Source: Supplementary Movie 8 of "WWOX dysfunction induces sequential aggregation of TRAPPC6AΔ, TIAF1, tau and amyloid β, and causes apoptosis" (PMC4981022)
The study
The authors examine where TRAPPC6A and its shorter isoform TPC6AΔ (lacking 14 amino acids near the N terminus) are found in cultured mammalian cells, how the growth factor TGF-β1 affects them, and how they interact with the protein WWOX.

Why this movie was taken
It follows tagged TPC6AΔ together with mitochondria in live cells exposed to TGF-β1 (5 ng/ml in the methods). The cells are most likely COS7 monkey kidney fibroblasts, transiently expressing EYFP-TPC6AΔ (green-yellow). MitoTracker Red marks mitochondria (red). One merged time-lapse fluorescence panel. The printed clock, read as minutes:seconds, runs from about 0 to 250 min over 26 frames, about 10 min apart. When TGF-β1 was added relative to the clock is not stated. Scale bar 0.02 mm (20 µm). Unsure: one passage of the text also cites this movie number for cells treated with the mitochondrial toxin CCCP, but a figure legend gives CCCP other numbers.

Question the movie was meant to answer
Does the distribution of EYFP-TPC6AΔ within the cell change over time during treatment, and how does it compare with the mitochondrial stain?

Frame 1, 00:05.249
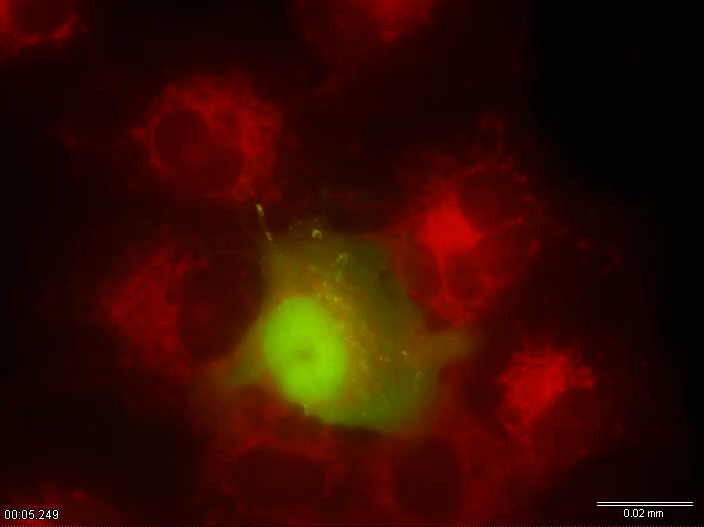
One transfected cell makes EYFP-TPC6AΔ, surrounded by neighbours that show only MitoTracker and so serve as internal controls for mitochondrial behaviour. In other work, TRAPPC6A is a small subunit of TRAPP complexes, which tether transport vesicles and activate Rab GTPases in ER–Golgi traffic, so a purely cytoplasmic, membrane-associated protein might be expected. MitoTracker Red accumulates in energised mitochondria. The experiment asks whether TPC6AΔ redistributes under TGF-β1, and whether it moves to or from mitochondria.

At the start of the record, TPC6AΔ is concentrated in the nucleus, sparing a central spot that is probably a nucleolus. The fusion, at roughly 45 kDa, is near the size that passes nuclear pores slowly by diffusion, so this enrichment suggests import or nuclear retention, although nuclear thickness and overexpression may exaggerate it. A weaker cytosolic pool fills the cell, and puncta cluster beside the nucleus and extend into a thin peripheral process; these could be vesicles, endosomes or protein aggregates.

Neighbouring mitochondria form networks around unstained nuclei, consistent with retained membrane potential. In the expressing cell, mitochondria and puncta share the perinuclear region, but widefield overlap cannot establish association. TGF-β1 may already be present, so this is not necessarily an untreated baseline.

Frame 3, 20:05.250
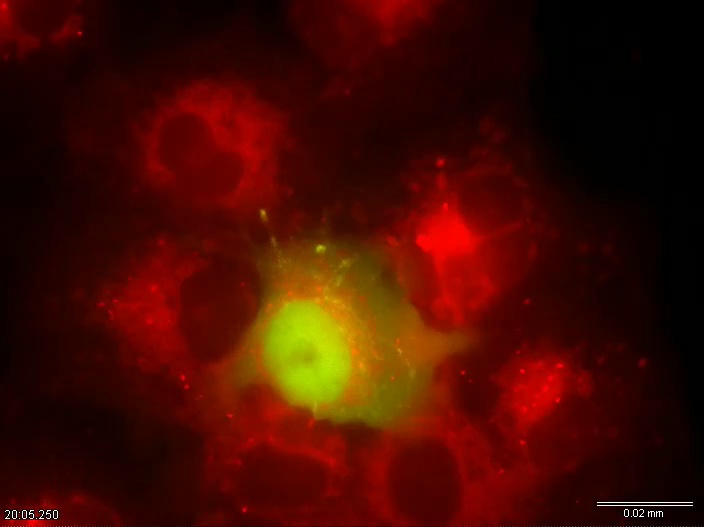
The expressing cell is already drawing in while TPC6AΔ stays mostly nuclear. Its footprint shrinks about 4% over these 20 min, the bright punctum at the cell edge moves about 3 µm inward, and the tip of the thin process retreats about 1 µm. The chain of puncta keeps its order, which favours tethered organelles or aggregates riding on a retracting margin over freely moving carriers, although 10-min sampling misses fast traffic.

The nucleus remains strongly labelled and the probable nucleolus is still excluded. The surrounding cytosol brightens by roughly 10–25%, but the nucleus brightens by about 9% too and its share of total EYFP does not fall. A thicker, less spread cell, with some added EYFP signal, explains this better than rapid export.

The mitochondrial stain changes more. It strengthens around the expressing cell's nucleus, while several neighbours gain bright dots and their networks look hazier. Because untransfected cells do this too, TPC6AΔ overexpression is not required. Continued dye loading, mitochondrial fragmentation, dye entering lysosomes or light stress could contribute; a focus shift could also blur the networks. Brighter stain alone does not show higher membrane potential.

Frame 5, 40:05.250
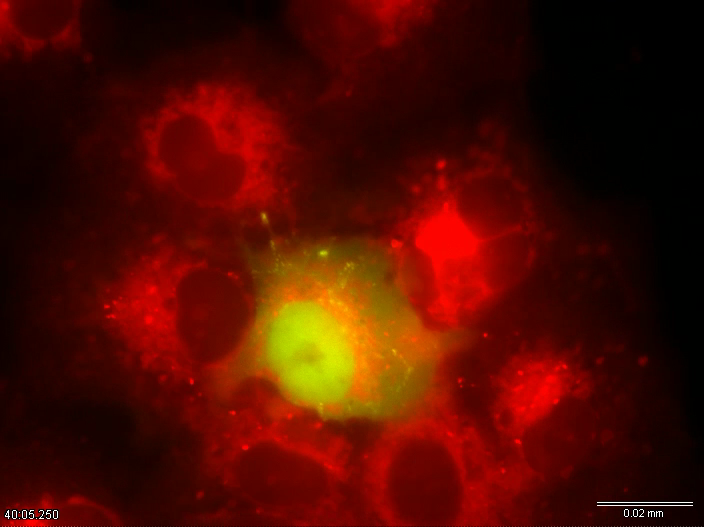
TPC6AΔ still shows no clear move out of the nucleus by 40 min: the nucleus remains by far its strongest pool, the probable nucleolus is still excluded, and nuclear brightness is unchanged. The cytosol beside it brightens slightly while the cell's footprint shrinks another 5%, as expected if the cell thickens as it draws in. The puncta in the thin process keep their order but are carried inward by almost 1 µm, and the punctum near the edge by about 1 µm. A short row lying away from the nucleus also persists. Moving together at this slow pace strengthens the case for anchored organelles or aggregates; a row could reflect attachment along a cytoskeletal track, but that is a guess.

MitoTracker keeps rising steadily in expressing and non-expressing cells alike, which fits continued dye uptake better than an effect of TPC6AΔ. The binucleate-looking neighbour again shows a textured mitochondrial network, so its earlier haze was probably focus rather than fragmentation. The stronger mitochondrial signal around the expressing cell's nucleus therefore need not mean TPC6AΔ is joining mitochondria. The cell's broad extension between neighbours fades and shortens by 1–2 µm, part of the same modest retraction.

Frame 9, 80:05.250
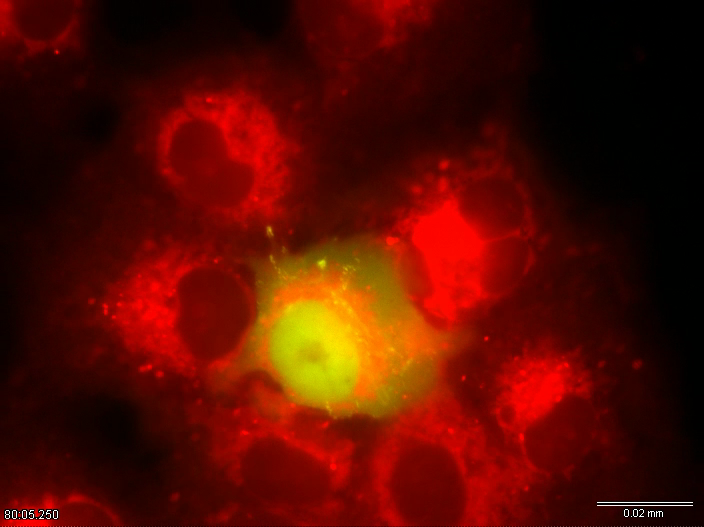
TPC6AΔ remains mainly nuclear through 80 min, with the probable nucleolus still excluded. Cytosol near the nucleus brightens by roughly 5–10%, but nuclear brightness falls only about 2% and the nucleus keeps its share of total EYFP, so the shrinking cell is probably thickening rather than exporting TPC6AΔ. Total EYFP does not fall, so bleaching is not evident. MitoTracker haze also rises over unlabelled neighbouring nuclei, so the extra mitochondrial-channel signal over the expressing nucleus is probably out-of-focus dye.

The clearest change is in cell shape. The expressing cell draws in its margin beside the thin process, and the punctate tip moves about 3 µm toward the cell body over 40 min. The bright punctum near that edge also shifts inward, while the chain in the process keeps its order. The puncta are therefore probably carried by slow cortical retraction rather than transported individually. The broad extension between neighbours persists and no longer shortens.

The perinuclear mitochondrial zone grows denser, with TPC6AΔ streaks more visible within it. Neighbours brighten too, so dye uptake remains likely, and the overlap does not establish recruitment to mitochondria.

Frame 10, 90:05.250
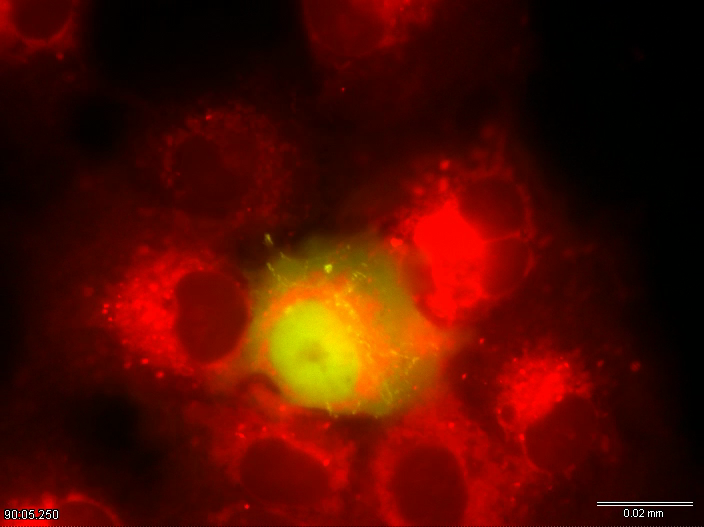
One untransfected neighbour, the one with the bilobed or paired nuclei, abruptly loses most of its MitoTracker signal within 10 min. Its network is reduced to faint, separate rounded bodies, while adjacent cells stay bright, so neither field-wide bleaching nor a lamp change explains it. Haze over its nucleus falls by almost half, and the signal across the thin cytoplasm beyond it falls further, which argues against simple defocus and suggests dye left the whole cell. Mitochondrial depolarisation with fragmentation, perhaps by permeability transition, or plasma membrane leakage would fit; TGF-β1, light stress or spontaneous injury could be the trigger. The cell makes no detectable TPC6AΔ, so its own expression of the fusion is not the cause. Its nuclear and mitochondrial outline persists without obvious shrinkage, so death is not established, but its thin margin can no longer be seen well enough to judge retraction.

In the expressing cell, TPC6AΔ remains mainly nuclear and its mitochondria keep their stain. The process tip retracts about another 1.5 µm. Peripheral puncta now look like short rods, especially opposite the process; sharper focus could reveal this, so new assembly is uncertain.

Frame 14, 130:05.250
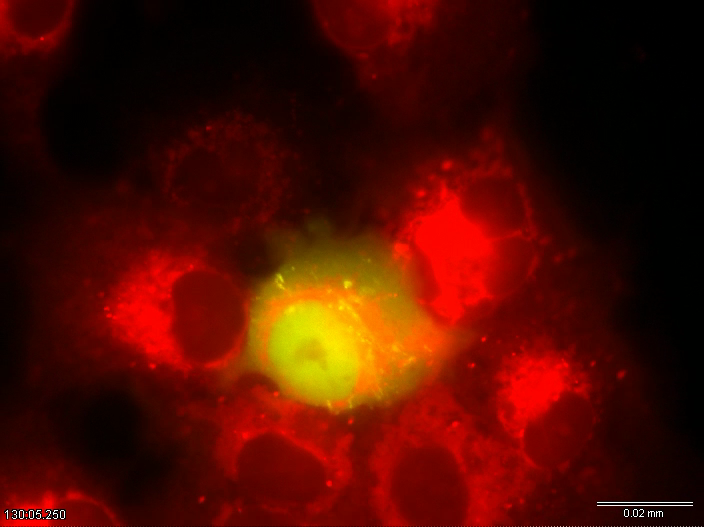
The expressing cell now finishes retracting its thin process. The punctate tip draws in about 9 µm over these 40 min, slowly at first, fastest between about 100 and 120 min, then nearly stopping as it reaches the cell body. The TPC6AΔ puncta bunch into a compact cluster there, which supports passive carriage with the retracting process. The bright punctum and its companions farther along the same side also move 3–5 µm toward the nucleus, so the whole region is swept inward, not only the process. This speed-up would fit loss of an adhesion under actomyosin tension, though no adhesion marker is present.

From about 110–120 min, hazy rounded lobes bulge beyond the nearby margin and reach farther by 130 min. They contain diffuse TPC6AΔ but no distinct puncta, so they could be blebs or raised ruffles lying out of focus. TGF-β1, light stress or spontaneous motility could underlie this remodelling.

TPC6AΔ remains mainly nuclear, with no clear export. The MitoTracker-depleted neighbour keeps its faint ring of dots without recovery or obvious disintegration and dims a little more, so its dye loss is sustained rather than a flicker.

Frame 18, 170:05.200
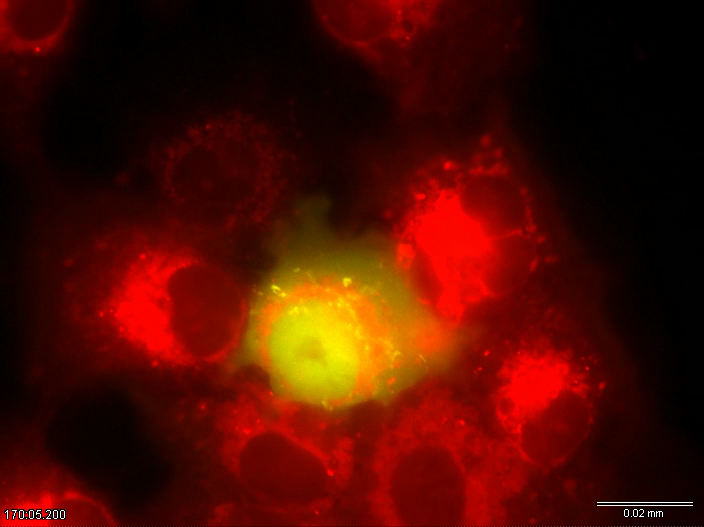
The expressing cell turns from retracting to extending at the same margin. Its hazy lobes, filled with diffuse TPC6AΔ, merge into a sheet whose foremost finger advances about 4 µm toward the MitoTracker-depleted neighbour over 40 min. Blebs in other cells retract within a minute or two (PMC4632591), so growth sustained across successive frames favours a lamellipodium or raised ruffle, probably driven by actin, though actin is unlabelled. A rounded knob near the opposite side of the nucleus is prominent at 150 min and much reduced by 160 min, so bleb-like activity may continue elsewhere. TGF-β1 often promotes motility, but spontaneous protrusion is equally possible here.

The rod-like TPC6AΔ cluster left by the process does not enter the sheet. It tilts and moves about 2–3 µm toward the nucleus, opposite to the edge, so only the soluble pool fills the new protrusion. Rearward cortical flow could carry the cluster.

TPC6AΔ remains mainly nuclear, without clear export or mitochondrial recruitment. The neighbour beside that nucleus packs its mitochondria more densely against its own nucleus. The bright neighbour touching the expressing cell slowly draws its outermost mitochondria inward, about 2 µm. The depleted neighbour shows no recovery.

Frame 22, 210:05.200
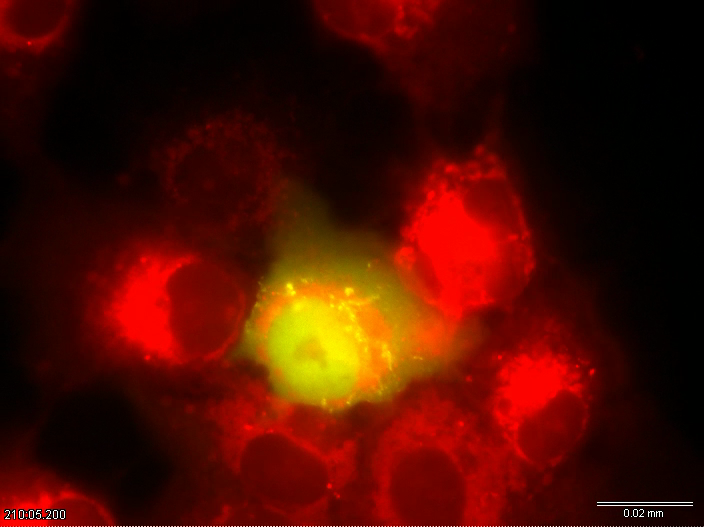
The bright neighbour touching the expressing cell now contracts faster. Its outermost mitochondria were already drifting slowly inward; here they draw in by another 4 µm or so, mostly after 190 min, and line up along a sharpening border beside its nuclei, while a darker gap opens beneath it. The sheet joining its apex to the next cell also starts to narrow. Actomyosin contraction with loss of adhesion would fit, as would early rounding from stress. The neighbour on the expressing cell's opposite side loses outlying mitochondria and keeps a compact perinuclear crescent whose edge has not yet moved, so mitochondrial compaction does not require TPC6AΔ expression. TGF-β1 and accumulated light exposure both remain possible causes.

The expressing cell keeps remodelling. Its leading finger swings about 7 µm sideways toward the MitoTracker-depleted neighbour, advances 2–3 µm and tapers, while a second lobe, between the neighbours, extends until about 190 min and then shortens by about 2 µm and blurs. Diffuse TPC6AΔ fills both; the puncta stay behind around the nucleus and perinuclear zone, with the former process cluster shifting slightly along the nuclear margin.

Nuclear TPC6AΔ shows no clear export, and the depleted neighbour does not recover.

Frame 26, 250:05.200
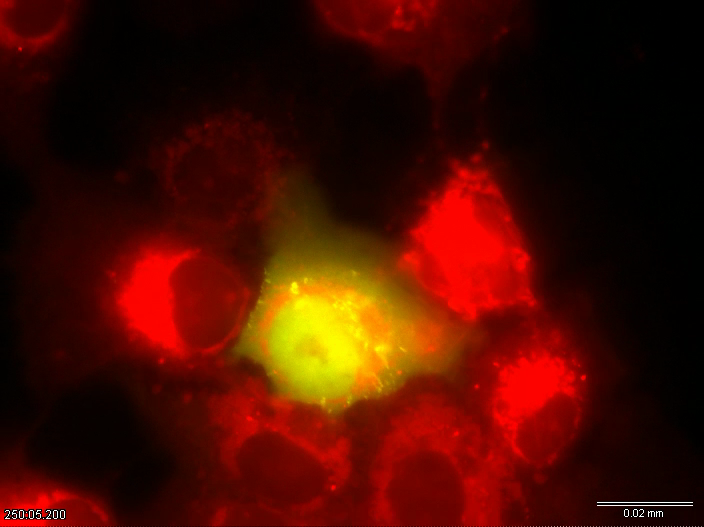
The bright neighbour touching the expressing cell keeps contracting, but it becomes angular rather than round. Its far border, bulging at 210 min, is nearly straight by about 230 min and runs between a tapered apex and a sharp lower corner, with its nuclei flattened behind it. The broad sheet joining its apex to the next cell, nearly 20 µm wide at 210 min, thins to a few strands by 250 min. Straight edges between corners and stretched strands suggest actomyosin tension across remaining adhesions, which weakens the earlier suggestion of early rounding. The opposite neighbour now draws the edge of its mitochondrial crescent inward by 4–6 µm, again without detectable TPC6AΔ of its own.

The expressing cell's remodelling slows. Its finger extends about 2 µm more toward the MitoTracker-depleted neighbour, and its second lobe changes little overall. Puncta and rods shift slightly but stay around the nucleus and perinuclear zone, while diffuse TPC6AΔ fills the protrusions. The depleted neighbour remains unrecovered some 160 min after its loss.

Over 250 min, TPC6AΔ stays mainly nuclear, with no clear export or mitochondrial recruitment; the nucleus holds about 40% of total EYFP throughout. One cell without a dated TGF-β1 addition cannot exclude an earlier or subtler response.

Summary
TRAPPC6A belongs to TRAPP complexes that, in other work, guide ER–Golgi vesicle traffic. Here, one cell instead concentrates EYFP-TPC6AΔ in its nucleus, sparing a probable nucleolus, with a weaker diffuse cytosolic pool and long-lived puncta. This arrangement suggests nuclear import or retention, though overexpression may contribute.

MitoTracker rises in most cells over the first 40–80 min, probably through continued dye uptake. The expressing cell draws in from the start, losing about 13% of its footprint by 80 min. By 90 min one untransfected neighbour abruptly loses most of its stain and does not recover. The expressing cell retracts its thin process, fastest at about 100–120 min, and its puncta gather nearer the nucleus. From about 110–120 min it pushes out a hazy protrusion filled with diffuse TPC6AΔ but without distinct puncta; this persists to 250 min. The touching neighbour draws mitochondria inward slowly from about 80 min and faster after 190 min, becomes angular, and its link to the next cell thins to strands; the opposite neighbour compacts its crescent mainly after 210 min. TGF-β1, light stress and spontaneous motility could each drive this remodelling.

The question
The movie answers this partly. The main TPC6AΔ pool does not clearly relocate: it is nuclear at 0, 40, 90, 170 and 250 min. Near-nuclear cytosol brightens by roughly 40–50%, more than the nucleus (about 20%), but the nucleus keeps about 40% of total EYFP, so cell thickening explains this better than export. The minor pools do change: peripheral puncta move inward from the start, about 6 µm for the brightest by 80 min and as much again by 130 min, and diffuse protein fills the new protrusion at 170 and 250 min. Both changes follow cell shape.

TPC6AΔ does not reproduce the mitochondrial pattern. Puncta and mitochondria share the perinuclear zone from the start, and increasing overlap there accompanies brighter MitoTracker and puncta moving inward. Even isolated puncta register in the mitochondrial channel, at a level that stays flat as MitoTracker rises; this looks like EYFP contribution, so merged overlap alone cannot show recruitment or exclude contact. One expressing cell, no untreated control and an undated TGF-β1 addition prevent attribution to treatment.

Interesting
First, one untransfected neighbour loses its MitoTracker signal between 80 and 90 min while adjacent cells stay bright. The loss is clear; depolarisation or membrane leakage is a guess. A potential-sensitive dye plus a membrane-impermeant death dye, with and without TGF-β1 and at lower light doses, would separate the causes.

Second, TPC6AΔ puncta and rods persist and stay out of the protrusion that diffuse protein enters, suggesting two pools. I am fairly confident of this separation, but not whether the puncta are organelles or aggregates; TPC6AΔ forms cytosolic aggregates in COS7 cells when WWOX is knocked down (PMC4414138). Photobleaching recovery, endosome and Golgi markers, and endogenously tagged protein could tell.

Third, neighbours without detectable TPC6AΔ draw their mitochondria into compact perinuclear masses, clearest at 250 min. The compaction is clear in two cells; its cause is uncertain. It could reflect cell contraction or dynein-driven transport. Imaging actin and microtubules while inhibiting myosin II or dynein, with TGF-β1 receptor blockade and light-dose controls, would test this.

